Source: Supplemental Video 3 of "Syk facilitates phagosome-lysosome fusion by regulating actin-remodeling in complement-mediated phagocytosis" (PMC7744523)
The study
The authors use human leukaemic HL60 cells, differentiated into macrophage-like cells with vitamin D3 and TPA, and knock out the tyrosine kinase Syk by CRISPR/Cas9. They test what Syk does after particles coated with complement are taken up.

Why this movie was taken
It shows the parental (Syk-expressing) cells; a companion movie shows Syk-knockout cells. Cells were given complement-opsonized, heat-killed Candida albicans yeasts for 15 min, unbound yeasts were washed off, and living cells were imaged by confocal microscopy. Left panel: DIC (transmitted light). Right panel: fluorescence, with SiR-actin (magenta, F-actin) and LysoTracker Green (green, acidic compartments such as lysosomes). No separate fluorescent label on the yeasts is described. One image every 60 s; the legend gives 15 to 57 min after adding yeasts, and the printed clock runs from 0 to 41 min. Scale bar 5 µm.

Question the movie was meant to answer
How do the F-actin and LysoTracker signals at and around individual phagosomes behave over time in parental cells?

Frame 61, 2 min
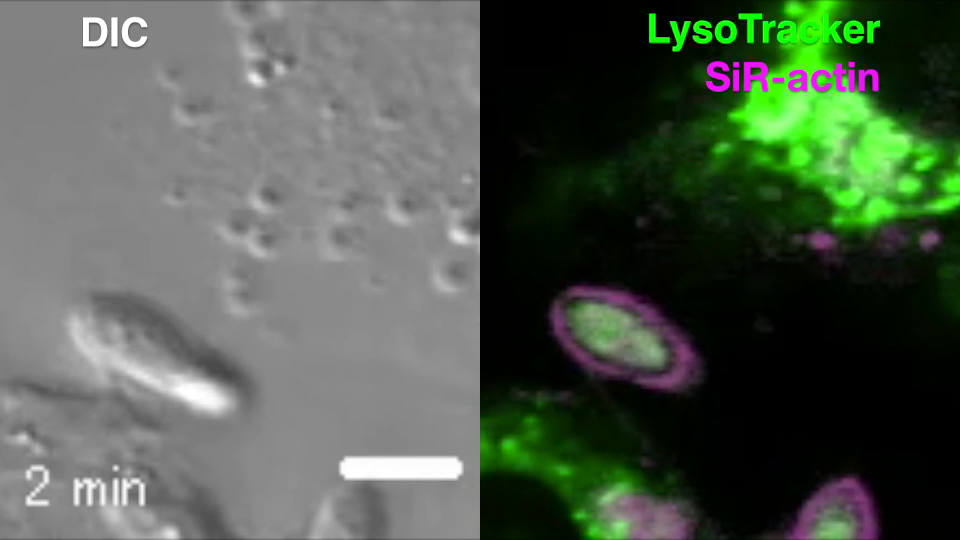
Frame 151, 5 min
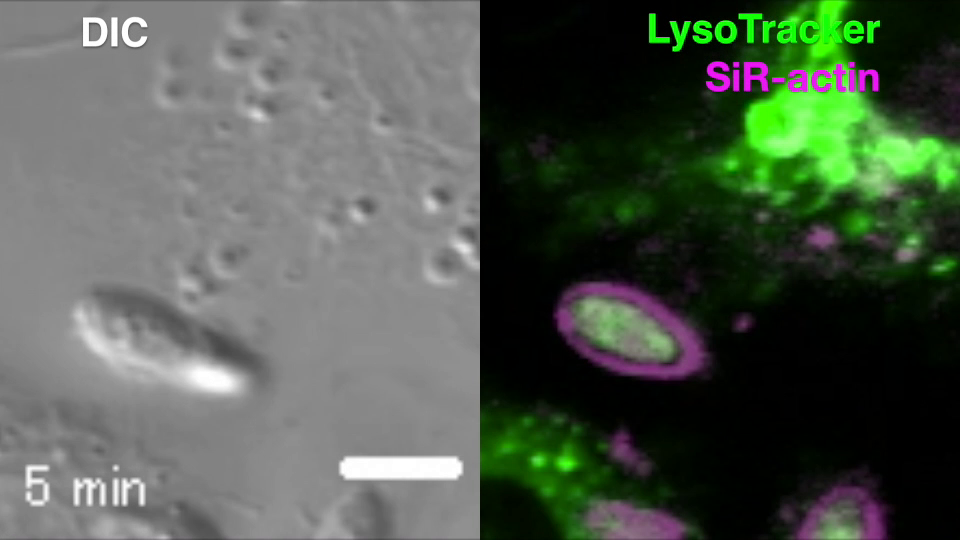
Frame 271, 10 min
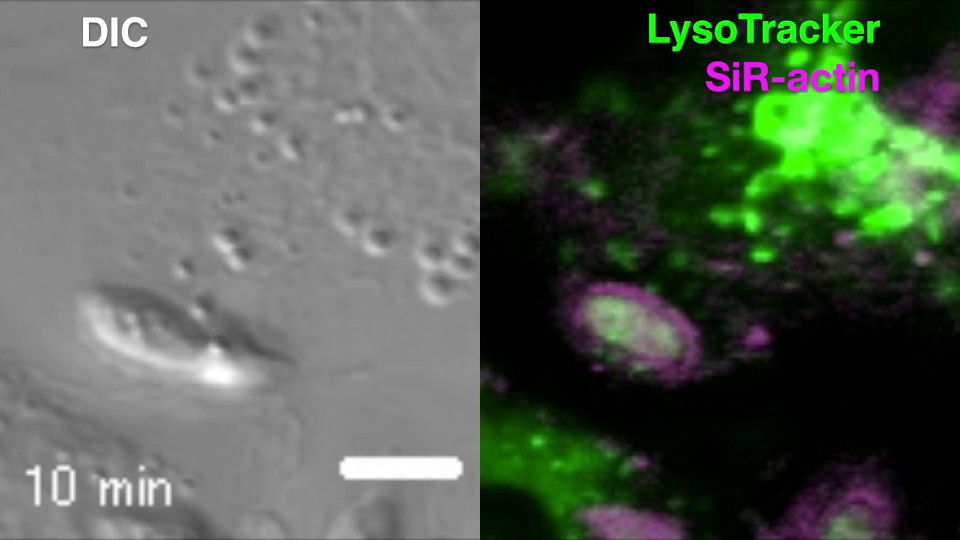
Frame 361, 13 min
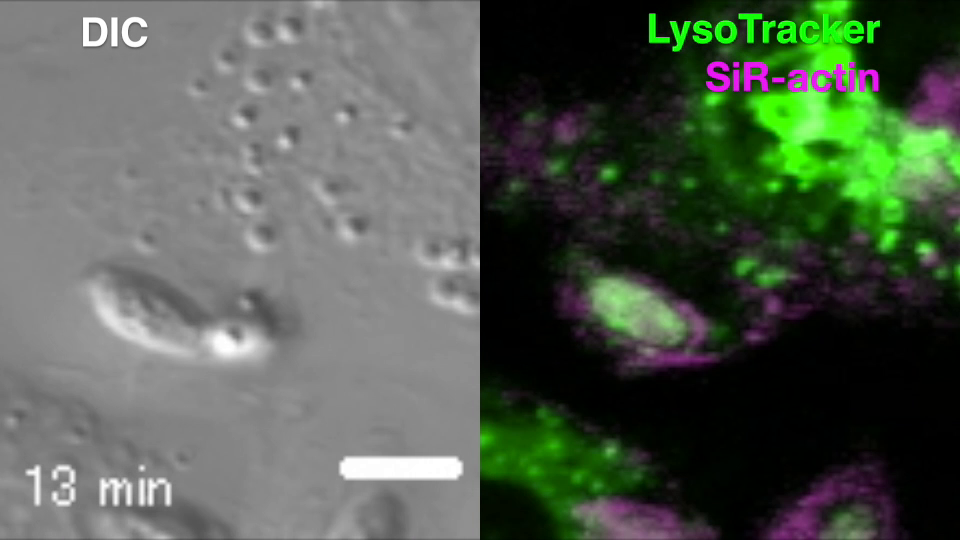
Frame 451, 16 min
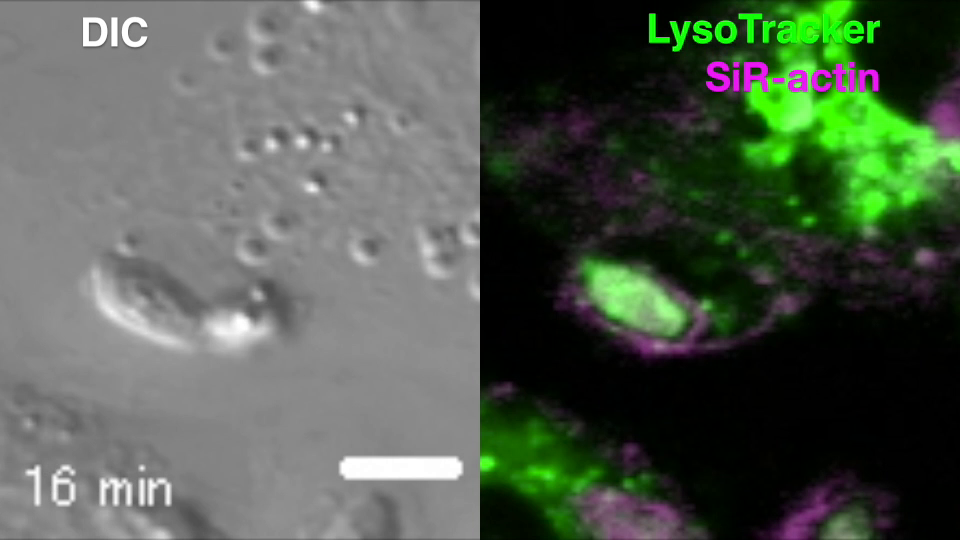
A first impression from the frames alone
An actin band runs between the two yeast bodies early, yet they end in one continuous acidic signal: possible late merging of two phagosomes. Seen: from about 2 min the SiR-actin band closes evenly around the first yeast alone. From 12 to 20 min it still crosses the neck as a sharp curved band between the first core and the pocket that holds the second body, while a separate outer arc runs beneath both. The neck band is gone after about 23 min, and LysoTracker bridges the neck at 36-39 min. Established knowledge: a host actin shell lies on the cytosolic side of phagosome membrane, so a shell crossing the neck would put host membrane and cytosol between the bodies. Inference: this conflicts with my reading of a mother and bud sharing one phagosome. Three explanations remain: two phagosomes that later fuse, an actin cuff squeezing the neck of one phagosome, or a second body that lay above or below the plane so the band only seemed to pass between them. The third is quite likely, because the second body was out of plane until about 20 min.

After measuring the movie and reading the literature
Two yeasts' acid signals overlap, no proven merger
In one pair of joined yeast bodies inside one macrophage, an actin band really lies between them and fades late, but the apparent merging of their acid signals needs nothing more than two over-bright neighbours, and the second body was out of the focal plane for most of the time the band was seen.

What cannot be tested comes first: there is no membrane marker, z-stack or bleaching, so whether the two yeast bodies ever shared a lumen is unknown. All that follows concerns one pair in one cell in one movie.

The actin band is real. In a frame fixed to the first yeast, actin at its neck end is strong at t1-7, dips at t8-11, returns at t12-25 and fades by about t32-34, while most of the rest of the shell has gone by t8-9. It lasts longer than the reader said. Part of the late measure is contaminated by the second body.

The merging is not supported. LysoTracker is clipped in both bodies. Green at the neck is already 191 of 255 when the second body can first be outlined and rises smoothly to clipping at about t29-30; nothing special happens at 36-39 min. Adding the halos seen at free edges across the measured gap predicts more green than observed at t22-26. At t28-39 the observed value lies within the predicted range, near its median. It exceeds the prediction from the sharpest edges, so a late bridge is not needed but is not excluded. A dark magenta line persists at the neck to the end, though yeast wall alone could give it.

Focus explains much of the rest. The yeast core shows in magenta whether or not it is acidic. At the second body's place magenta is almost nil at t9-13, low to t18 and plateaus at t24, when its DIC brightness also changes. So for most of the time the band 'crossed the neck', the plane did not contain the second body. From t24 distance and angle between the bodies hardly change; mother-daughter attachment is inferred. Against a pure focus account, neck actin persists at t20-25 with both bodies partly in view.

What remains is modest: actin lingers where two yeast lobes meet. It may be a ring round one phagosome's waist or a partition between two. Lower green at equal magenta in the second body at t19-21 hints at later acidification, weakened by its entry into the plane.

The paper reports shell loss then acidification; Fig 5c includes small remnants to 10-14 min and Fig 5a marks a doublet's bodies separately. Supplementary Figs S3 and S4 do not bear on it. The nearest known result is neck actin on budded yeast in Dictyostelium; actin cuffs on Candida hyphae and fusion of Cryptococcus phagosomes are also known. The other three movies could not test it.

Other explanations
These overlap; they are not exclusive.
1. Actin cuff round the neck of one shared phagosome, or uptake stalled at the neck. For: the neck band outlasts most of the shell by about 20 time points; known for two-lobed yeast in Dictyostelium. Untested: no membrane marker; body 2 out of plane to about t19. About 0.35.
2. Two phagosomes that stay separate. For: band between lobes; neck green below the halo prediction at t22-26; body 2 pixels at t19-21 with B 70-90 have G 130-211, against about 251 in body 1 edge pixels pooled over t18-22, a hint of later acidification; Fig 5a marks a touching doublet with separate arrows. Against: body 2 was then entering the plane. About 0.3.
3. Two phagosomes that fuse (the reader's idea). For: neck actin is lost and neck green rises more than the tightest edges predict. Against: typical halos suffice, no abrupt onset, clipped signal, dark magenta line persists (though that could be yeast wall). About 0.1.
4. The outer arc is a second cup round body 2, not the cell edge. It borders the black background and encloses green puncta from t12, fitting the cell margin. About 0.2.

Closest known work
Nearest: PMC3022777 (Clarke et al. 2010; opened by keyword): Dictyostelium engulfing budded yeast accumulates F-actin strongly at the mother-bud neck; uptake may stall, release or sever. Same: actin at the neck of a two-lobed yeast. Differs: amoeba, live mutant S. cerevisiae; no acidification in the passages read. Left as new: only one complement-coated heat-killed Candida pair in an HL60 macrophage with a late-lasting neck band.
PMC5897098 (opened by keyword): actin cuff at the neck of unsealed phagosomes round C. albicans hyphae, via CR3. Differs: partly external hyphae.
PMC2535564 (opened by keyword): Cryptococcus phagosomes fuse in J774 cells; so fusion is known, but not shown here.
PMC5964189 (opened by keyword): Syk and C. glabrata division; no neck actin in the matched passages.
PMC4324242 (abstract only): heat-killed C. albicans does not delay maturation as live cells do.

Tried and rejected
Neck green alone as proof of a bridge: rejected, since it clips and free-edge halos can supply it. My first averaged halo figure hid large differences between edges, so it was replaced by the edge-pair prediction, which was less one-sided. Timing of body 2's acidification: rejected, since magenta rises at the same time; the matched-magenta test gave only a weak hint. The t0 body-1 segmentation failed and was not used. No second two-lobed phagosome with both signals was found.

